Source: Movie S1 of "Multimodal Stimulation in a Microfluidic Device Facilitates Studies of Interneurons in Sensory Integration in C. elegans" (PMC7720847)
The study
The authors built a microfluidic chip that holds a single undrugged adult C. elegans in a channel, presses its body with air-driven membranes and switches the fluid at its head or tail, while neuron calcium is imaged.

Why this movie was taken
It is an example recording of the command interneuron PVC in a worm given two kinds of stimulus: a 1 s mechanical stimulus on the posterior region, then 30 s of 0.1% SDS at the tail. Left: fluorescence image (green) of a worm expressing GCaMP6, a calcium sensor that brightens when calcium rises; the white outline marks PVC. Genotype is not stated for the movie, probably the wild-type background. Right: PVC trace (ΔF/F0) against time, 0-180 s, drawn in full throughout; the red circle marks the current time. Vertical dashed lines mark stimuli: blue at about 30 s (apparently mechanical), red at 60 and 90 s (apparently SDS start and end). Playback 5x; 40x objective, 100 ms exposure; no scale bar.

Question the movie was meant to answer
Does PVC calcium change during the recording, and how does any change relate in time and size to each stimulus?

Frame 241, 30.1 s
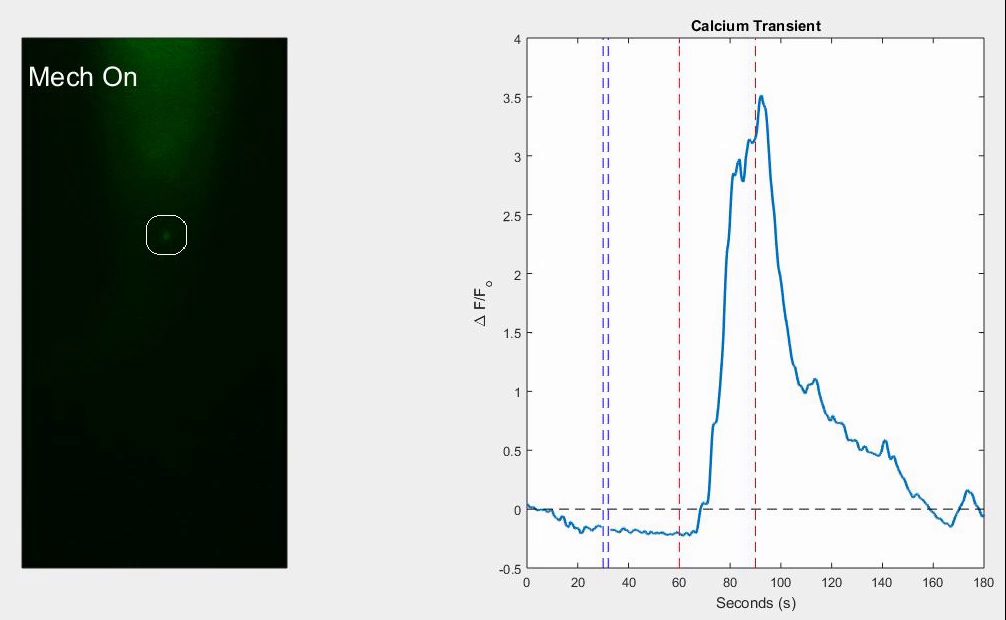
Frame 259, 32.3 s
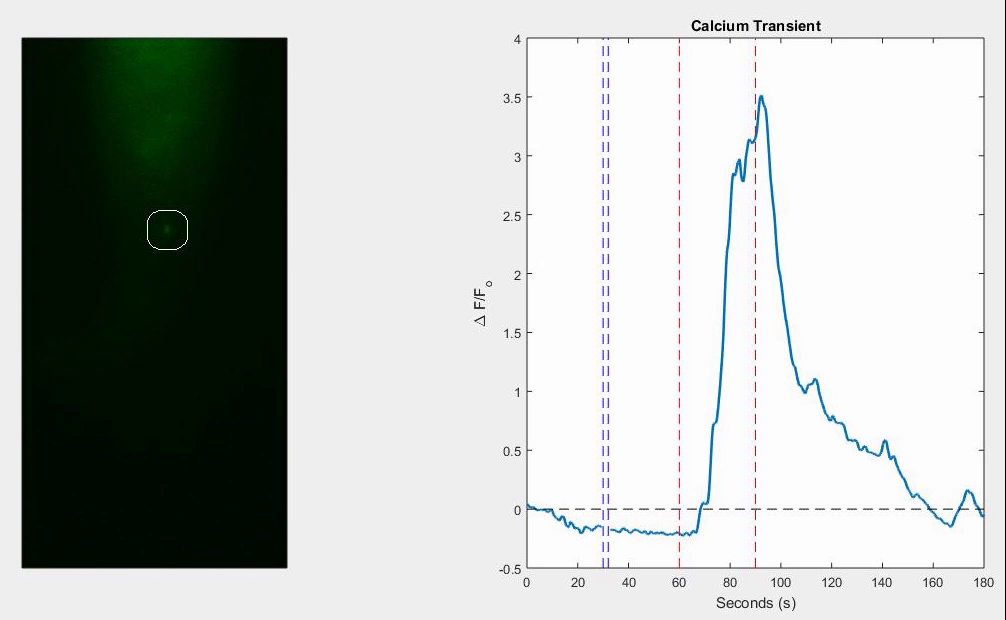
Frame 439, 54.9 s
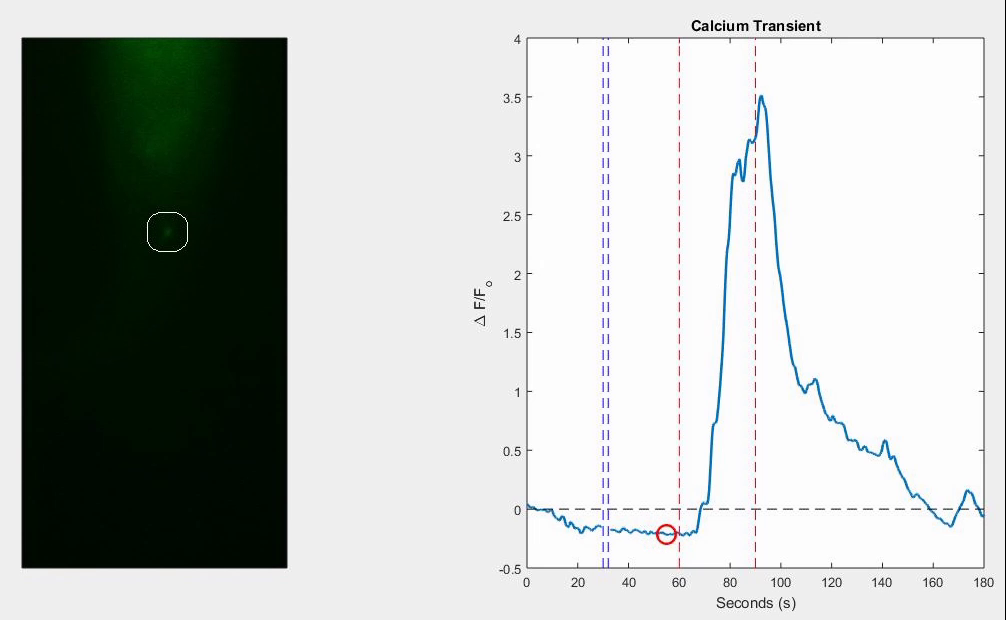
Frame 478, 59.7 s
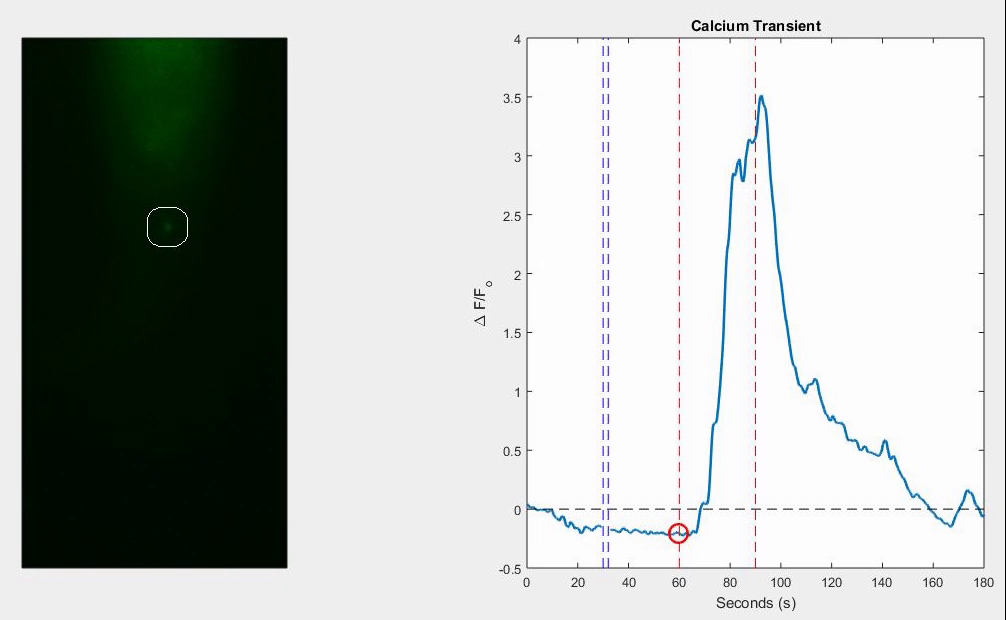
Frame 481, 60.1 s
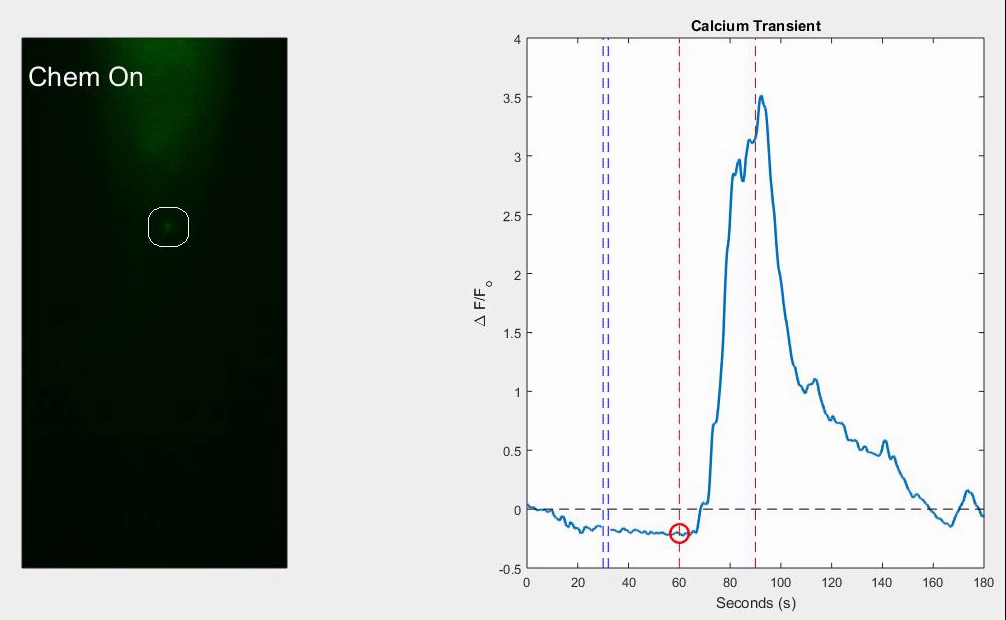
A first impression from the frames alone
The first stimulus is silent and the second gives a large response, the mirror image of the companion recording. Seen here: the press at 30-32 s gives no clear PVC calcium rise, and SDS at 60-90 s takes ΔF/F0 from about -0.21 to 3.51. My notes on the authors' companion recording describe the reverse order: 5 s of SDS gives no clear response, then a 1 s press gives a roughly tenfold brightening. In both, the first stimulus of either modality is silent and the second is effective. Inference: a first input could prime PVC or its inputs without raising calcium, for example by subthreshold depolarisation, neuromodulator release or relief of inhibition. A simpler reading is that this press was weak and that the companion's 5 s SDS pulse was too short, since the lag here is about 7 s. Two recordings cannot separate these.

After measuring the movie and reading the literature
A near-silent first stimulus precedes a big response
In both of the authors' example worms a first weak touch or brief chemical pulse left the PVC neuron almost unchanged while the second, different stimulus lit it up, which is the priming effect the paper itself reports in groups of worms with single-stimulus controls.

PVC is a command interneuron for forward movement that hears from touch neurons and the tail chemosensor PHB. The first reader noticed that a one-second press leaves PVC quiet in this worm and SDS at the tail then drives it hard, and that the companion recording shows the reverse order.

What cannot be shown comes first. The movies include no single-stimulus worm, so they cannot test priming, and I found no sham-first group matched for time in the chip. In the authors' counts the reverse order is weak: 11 of 34 against 3 of 22, Fisher p = 0.21. And 'silent' is slightly too strong. The trace is blank during the press; in the pixels the cell is 9.3% brighter, which 0 of 21 non-overlapping sham windows reach, although gut brightness also rose 5.1% and raw cell brightness only 1.6%. A small response is possible; a large one is not.

With that wording the observation holds in 2 of 2 recordings. Here calcium leaves baseline about 8 s after SDS begins and peaks at 3.51 at 92.8 s; pixels give a 7.4-fold rise without saturation, tracking loss or a matching gut change. In Movie S2, 5 s of SDS does nothing measurable, and the press gives a 10.9-fold rise, about 7-fold one second later. The same measurement therefore can see a press response.

It is not a discovery. The abstract and section 2.4 report it and name these movies as illustrations. SDS alone passes 0.5 in 5 of 30 wild-type worms, against 15 of 25 after a weak press (Fisher p = 0.0016), with larger maxima and areas. Buffer switches give no clear response in 10 worms.

Priming in wild-type PVC is thus the best group-level account, mainly for press then SDS. It is not a rule: 10 of 25 primed worms stay below 0.5, repeated weak presses do not sensitise, strong presses and long SDS habituate, and AVA does not show it. An unprimed worm can reach about 5, so this worm alone proves nothing. Mechanism is untested here: cat-1 and egl-21 lose significance by area, yet cat-1 keeps it by maximum, and both show a visibly larger first press in Fig. 5.

Nearest earlier work, sharing authors, found touch sensitising ASH and behaviour through FLP-20 (PMC6162336). Nothing remains as new. Verdict: real, correctly seen, the source paper's headline result.

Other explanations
1. In this one worm, SDS alone would have done it (about 25%). For: two unprimed worms in Fig. 5A-iii reach about 5, so 3.51 is within their range. Against: only 5/30 unprimed worms pass 0.5.
2. Weak press and short SDS are simply below threshold (about 90% as the reason the first stimuli are near-silent; the authors call them weak or subthreshold). Compatible with priming. For: weak press alone works in only 3/22. Alone it does not explain why a weak press gives about 5 in Movie S2, since in Fig. S5A-iii no single-press dot reaches 2.
3. Time in the chip or under light rather than the first stimulus (about 15% as a contributor). SDS comes at 60 s here but at about 30 s when given alone (Fig. 3D heatmap), where two unprimed worms brighten after SDS has ended. Against: a repeated weak press 20 s later does not grow. Not excluded.
4. Tracking, focus, exposure or saturation (under 5% for the large responses). For the +9% during the press this is about as likely as calcium.
5. Flow change at the SDS switch (under 5%): buffer switches give no clear PVC response, n = 10, though that control was reported without a prior press.

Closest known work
PMC7720847 (source; opened): the same result, the same movies, with groups and single-stimulus controls. Nothing is left as new.
PMC6162336 (opened at search terms; shares authors Chew, Cho, Lu and Schafer): a mechanical stimulus sensitises later chemosensory responses through FLP-20 from touch neurons and FRPR-3. Same logic in the mech-then-chem order, but in the sensory neuron ASH with glycerol and in behaviour, not in PVC calcium; it reports flp-20 expression in PVC.
PMC6894930 (opened at search terms): AIA responses are unreliable and delayed when AWA alone is driven and reliable with coordinated inputs; different neuron, coincident rather than sequential inputs.

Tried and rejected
A large press response hidden by the blanked trace: rejected; a rise of about 10% is not. Saturation, tracking loss, exposure or focus as the source of the SDS rise: rejected. Movie S2's tenfold as a fully plotted value: the 10.9-fold maximum is in or next to the blanked interval; the first plotted value is about 5 at 67.4 s. My first report called the +9% 'at the edge' of the shams; non-overlapping shams give 0 of 21, so it is stated more strictly now. First measuring script and first axis finding failed; axes were then taken from the displayed frame, so digitised values carry an error of about 0.02-0.03.

